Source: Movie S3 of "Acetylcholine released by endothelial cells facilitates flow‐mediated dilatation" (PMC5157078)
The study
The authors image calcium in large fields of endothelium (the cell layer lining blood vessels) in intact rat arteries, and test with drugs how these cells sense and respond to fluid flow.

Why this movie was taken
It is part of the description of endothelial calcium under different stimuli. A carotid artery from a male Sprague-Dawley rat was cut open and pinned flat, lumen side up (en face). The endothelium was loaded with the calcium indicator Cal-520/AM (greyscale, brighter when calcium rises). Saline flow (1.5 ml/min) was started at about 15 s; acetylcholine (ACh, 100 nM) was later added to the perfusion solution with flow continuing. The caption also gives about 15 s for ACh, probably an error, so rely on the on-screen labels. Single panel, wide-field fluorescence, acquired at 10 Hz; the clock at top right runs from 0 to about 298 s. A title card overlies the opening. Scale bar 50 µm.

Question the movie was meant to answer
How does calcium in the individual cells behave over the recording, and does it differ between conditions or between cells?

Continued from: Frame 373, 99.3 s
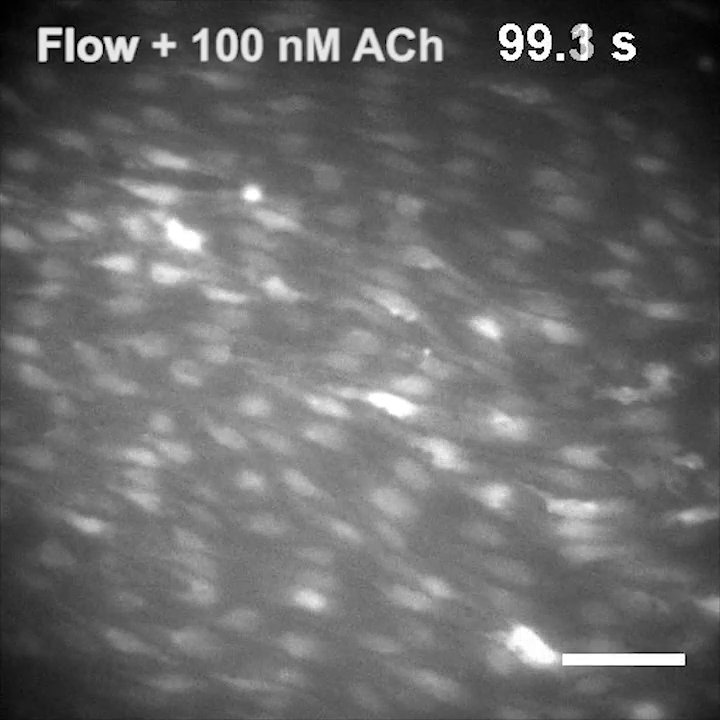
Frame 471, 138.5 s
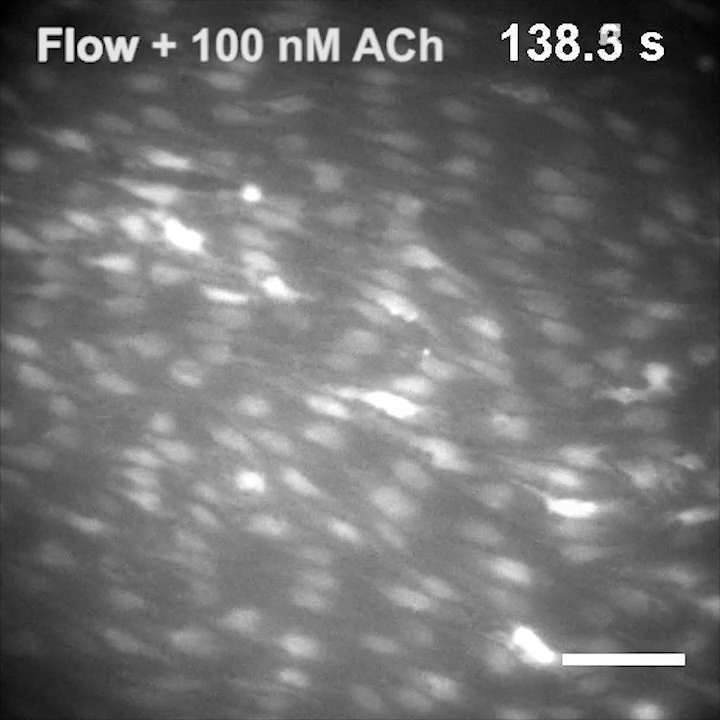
With ACh present, the endothelium keeps pulsing without fading for about 40 s, and more cells take part than late in the flow period. About 230 of some 290 resolved cells fire between 100 and 120 s and most of these fire repeatedly, whereas under flow alone the pulse rate had roughly halved over a similar time. The pulses also come faster: in cells that can be timed in both conditions, the typical interval shortens from 8.4 to 6.4 s.

The central pair's lower cell shows this, peaking about every 6 s with its low points rising step by step, while the upper-left cluster's right-hand cell and the scale-bar cell pulse so close together that they stay at the display ceiling. Stronger receptor drive probably makes more IP3, so each store reaches its release threshold sooner, perhaps with calcium entry sustaining the floor.

Most cells keep their own phase, but neighbours can fire in sequence. At about 112–114 s and again at about 119–121 s, the lower-right elongated cell is followed within about a second by the cell beneath it, which peaks just before or with the next one down. Such repeated order suggests local coupling over two or three cells, with no sheet-wide front.

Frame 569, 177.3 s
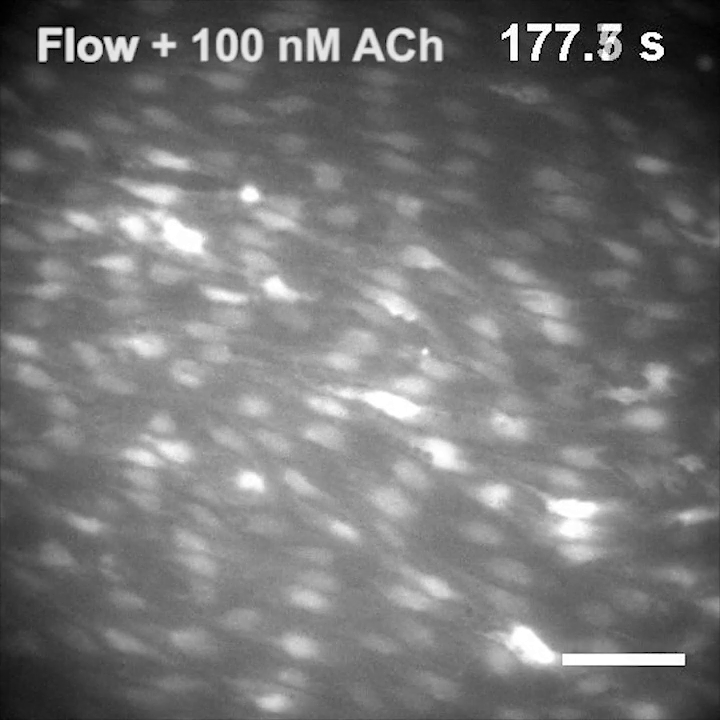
The endothelium sustains its ACh response, now about 80 s old, as a steady population of oscillating cells: just over 200 of some 290 resolved cells fire in each 20 s, and the pulse rate over the field hardly changes. Receptor drive has evidently not yet waned.

Cells differ in rhythm. The two touching cells right of the central pair fire every 9–10 s, near 143–144, 152 and 162 s, usually together or about a second apart. The central pair's lower cell and a cell below and right of it fire every 6 s or so with raised low points. The upper-left cluster's right-hand cell and the scale-bar cell remain at the display ceiling, where any pulsing would be hidden. Prolonged signals like these probably need rapid repeated release, calcium entry or both.

The two cells directly beneath the lower-right elongated cell have pulsed since early in the ACh response, and here they fire with it or within about a second, near 157–158, 163–165, 170–172 and 178 s. Repeated near-coincidence suggests local coupling. In earlier carotid work, small groups of cells likewise appeared to pass oscillatory waves between them, with no fixed direction and no synchrony across the sheet [PMC4836367]. By 177.3 s a separate group farther up the right side has also risen.

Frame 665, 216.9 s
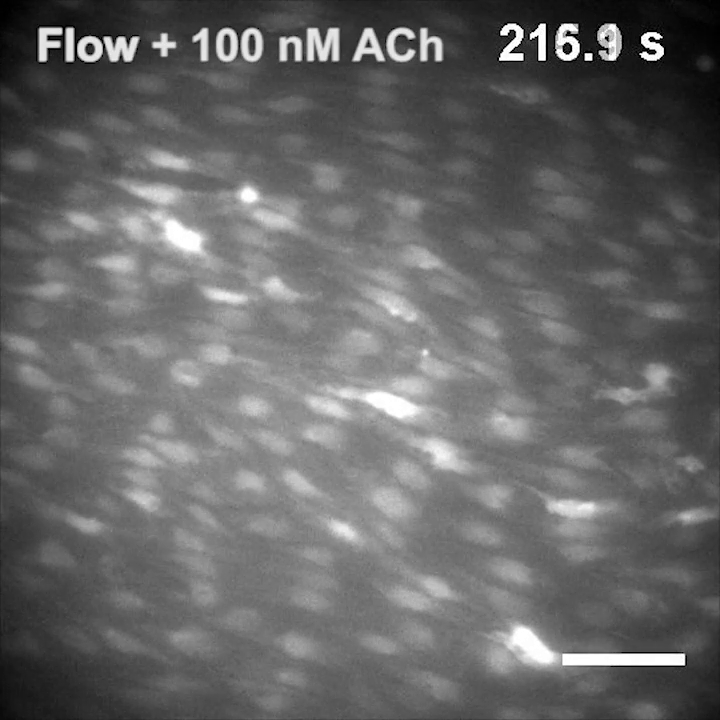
The endothelium's ACh response has turned down, and the turn is abrupt. Pulsing continues at its earlier rate until about 204 s; within about 4 s the share of strongly raised cells drops to about a third, and by 216 s both the pulse rate and the average signal are clearly lower. The lower-right elongated cell and the two beneath it fire together near 204–205 s, then the lower two fire again only weakly near 212–213 s.

Adaptation of receptor or phospholipase C signalling, or smaller refilled stores, could explain the fall. Its sharp, sheet-wide start would also fit a drop in ACh or flow reaching the cells; the label says both continue, and the movie cannot separate these. Bleaching alone would not act so suddenly.

Release has not stopped. The central pair's lower cell still peaks near 201, 207 and 214 s but falls further between pulses, and the cell beneath the left of the pair keeps its own rhythm. The elongated cell, near the display ceiling for much of the ACh response, again shows clear dips between pulses. The scale-bar cell and the upper-left cluster's right-hand cell stay saturated. The weakest responders fall silent first, as expected if IP3 drops below one cell's threshold after another.

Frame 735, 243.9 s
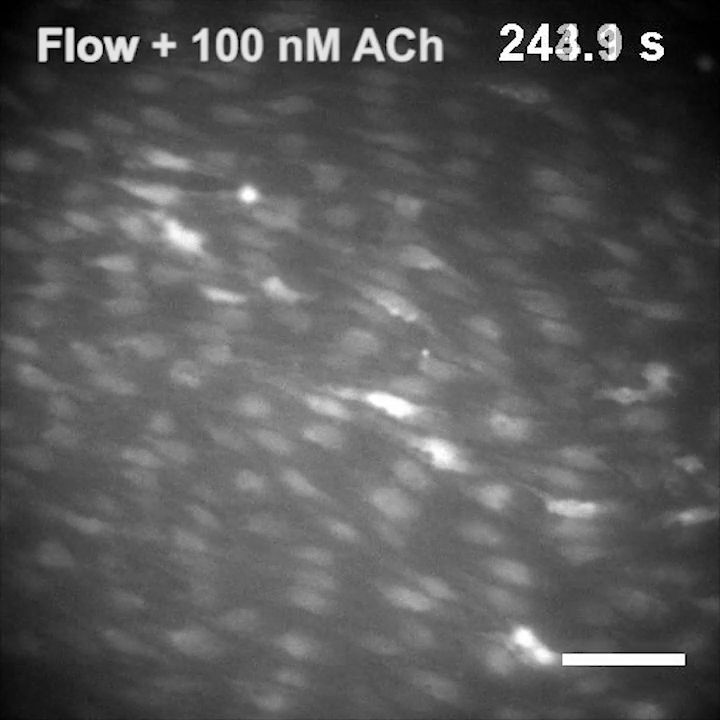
The endothelium's ACh response keeps declining, yet many cells still cycle their calcium: about 115 of some 290 resolved cells fire between 217 and 244 s, 65 of them more than once, and the typical cell's signal has fallen back to about its level before ACh. The central pair's lower cell peaks near 221, 226, 234 and 244 s. A separate cell, about 75 µm to its lower left, does nearly the reverse, peaking near 218, 224, 231 and 239 s.

Opposite timing under the same perfusion argues against pulses in flow or ACh supply. These two cells fired almost together for much of the flow period and slid through different phases under ACh, so they are probably not locked to each other. Each cell's own cycle of IP3-receptor release, feedback inhibition and pump recovery explains this best. Intervals lengthen from about 6 to 8–10 s, in keeping with falling IP3.

The upper-left cluster's right-hand cell leaves the display ceiling and falls slowly, while its neighbours keep weaker pulses. The lower-right elongated cell pulses with incomplete recovery, and the scale-bar cell shows shallow dips, so both stay raised on average. Bleaching may add to the general dimming.

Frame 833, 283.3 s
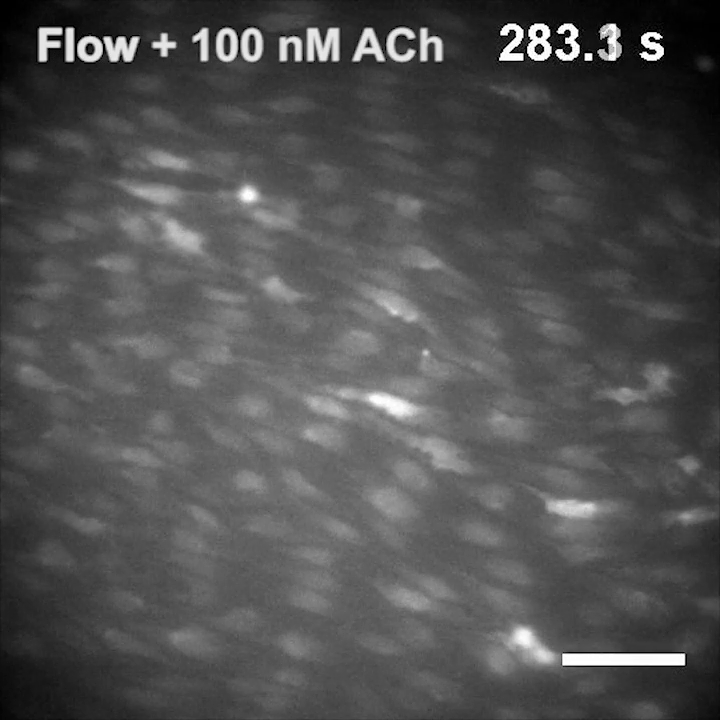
The endothelium's ACh response has narrowed further: about 55 cells fire between 244 and 264 s and 35 between 264 and 284 s, and the typical cell is now only a few percent above its pre-flow signal. The central pair's lower cell slows and weakens step by step, peaking near 251, 261 and 274 s, each time lower. Its opposite-phase partner to the lower left does the same, near 247, 256, 265 and 277 s. Both cells are therefore running down, with longer intervals and smaller releases, as expected when IP3 or store calcium falls toward the level that no longer triggers release.

The lower-right elongated cell fires near 248, 257, 264 and 274 s; its pulse at 264 s is strong but those on either side are weak. The scale-bar cell has left its plateau and oscillates fully, every 6–7 s, spreading along its length at each peak and shrinking to a compact core between them. Its persistence shows that cells differ in how long they can keep this cycle going.

The elongated cell is smooth only at its peak and ragged before and after, so raggedness may mark lower calcium or dye in organelles, weakening my cytoplasm-first reading.

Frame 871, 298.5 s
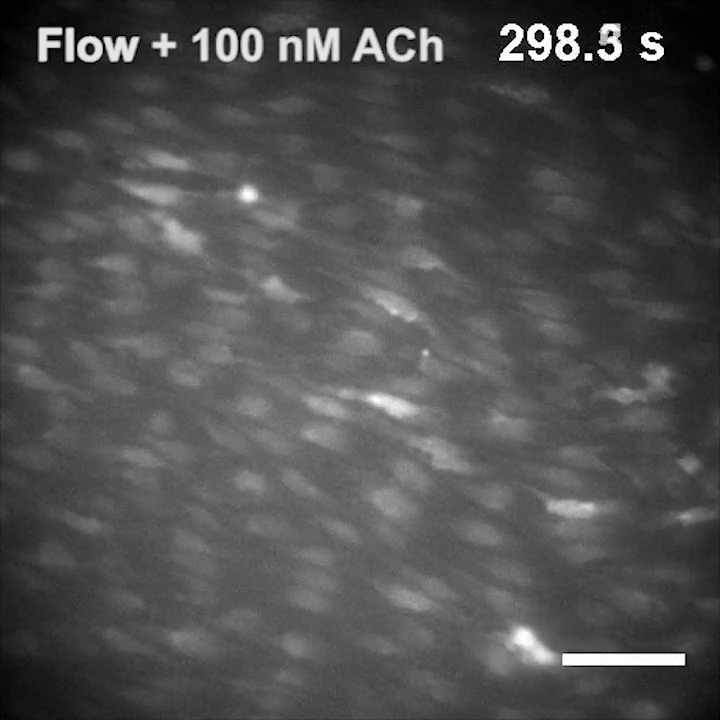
The endothelium ends the recording largely quiet under the flow plus ACh label, with the strongest calcium cycling left in the cell beside the scale bar. It brightens along its whole length near 285 s, shrinks to a dimmer compact core by about 288 s, brightens again near 291–292 s, is dim near 296 s and is rising again at 298.5 s. This period of nearly 7 s continues its earlier rhythm and fits IP3-receptor release alternating with pump uptake, although calcium entry may help refill the store.

About 15 other cells still give weaker pulses, including members of the upper-left cluster, a cell below the compact spot and one at the left edge. Most of these are far from the scale-bar cell and keep other timing, so its pulses are not visibly spreading. The central pair's lower cell gives only a faint rise near 286 s.

The typical cell is back within a few percent of its pre-flow signal, with bleaching perhaps hiding a small remaining rise. The pair's upper cell is an exception: it still fluctuates well above its resting level, so its calcium remains raised. Across the movie, both flow and ACh evoked largely asynchronous oscillations; ACh made them faster and recruited more cells, and cells differed throughout in threshold, rhythm and persistence.

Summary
The arterial endothelium senses flow and ACh through cytosolic calcium, which elsewhere is known to drive nitric oxide synthase and potassium channels that relax smooth muscle. Here the sheet was quiet until about 19 s. Flow then raised calcium in about 20 of some 290 resolved cells by 20.9 s and in most of the sheet by 23 s. Most responders fired repeatedly, first about 6–7 s apart, on a raised floor. Under steady flow the pulses slowed and fewer cells took part, yet about a third still fired between 70 and 95 s. From about 97 s, just after the ACh label appeared, many cells rose again. Over 200 cells then pulsed, without running down, until about 204 s. The response fell abruptly and kept waning, and by the end about 15 cells pulsed, the cell beside the scale bar most strongly. IP3-driven store release, receptor feedback and pump recovery probably explain the cycling, but this movie tests no pathway. In the study's companion carotid recording (Movie S8), atropine silences flow responses, so flow and added ACh probably share muscarinic signalling. No front crossed the sheet, although a few touching cells repeatedly fired together or in sequence.

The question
Individual cells gave single transients, regular oscillations or prolonged high signals, and differed in threshold, delay, amplitude, rhythm and persistence. The movie shows this clearly (20.9, 28.9, 71.3, 138.5 and 298.5 s). Conditions differed too. The flow response ran down over about a minute, whereas under ACh more cells pulsed, at a stable rate for about 100 s, and intervals shortened from 8.4 to 6.4 s in 115 cells timed in both. ACh always came second and on top of flow, in one artery. The companion flow-only carotid recording (Movie S1) shows a steady decline with no second rise, which supports ACh as the cause here. Why the response fell from 204 s is unclear: adaptation and reduced delivery of ACh or flow would look alike. Display saturation hides pulsing in the brightest cells, and bleaching and out-of-focus light limit amplitude comparisons.

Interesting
Cells that responded strongly to flow generally responded strongly to ACh, and early responders to one tended to be early to the other. Almost none responded clearly to flow alone. A shared muscarinic pathway with fixed cell-to-cell sensitivity would explain this. Confidence is moderate, because saturation compresses amplitudes; reversing the stimuli and mapping receptors would test it.

Two cells about 75 µm apart fired nearly together under flow, drifted in relative phase under ACh and alternated at 226–244 s. They are probably independent oscillators, with moderate confidence. By contrast, the lower-right elongated cell and the two beneath it repeatedly fired in order or together, about a second apart (112–121 s and later), which suggests short-range coupling. Faster imaging, gap-junction block and local IP3 uncaging could test both.

Several cells changed between ragged and smooth signals, and the lower-right elongated cell became smooth only at its peak near 264 s. This could reflect calcium reaching the nucleus, or organelle-trapped dye masked at high calcium. Confidence is low; confocal imaging with nuclear- and cytosol-targeted sensors would distinguish these.

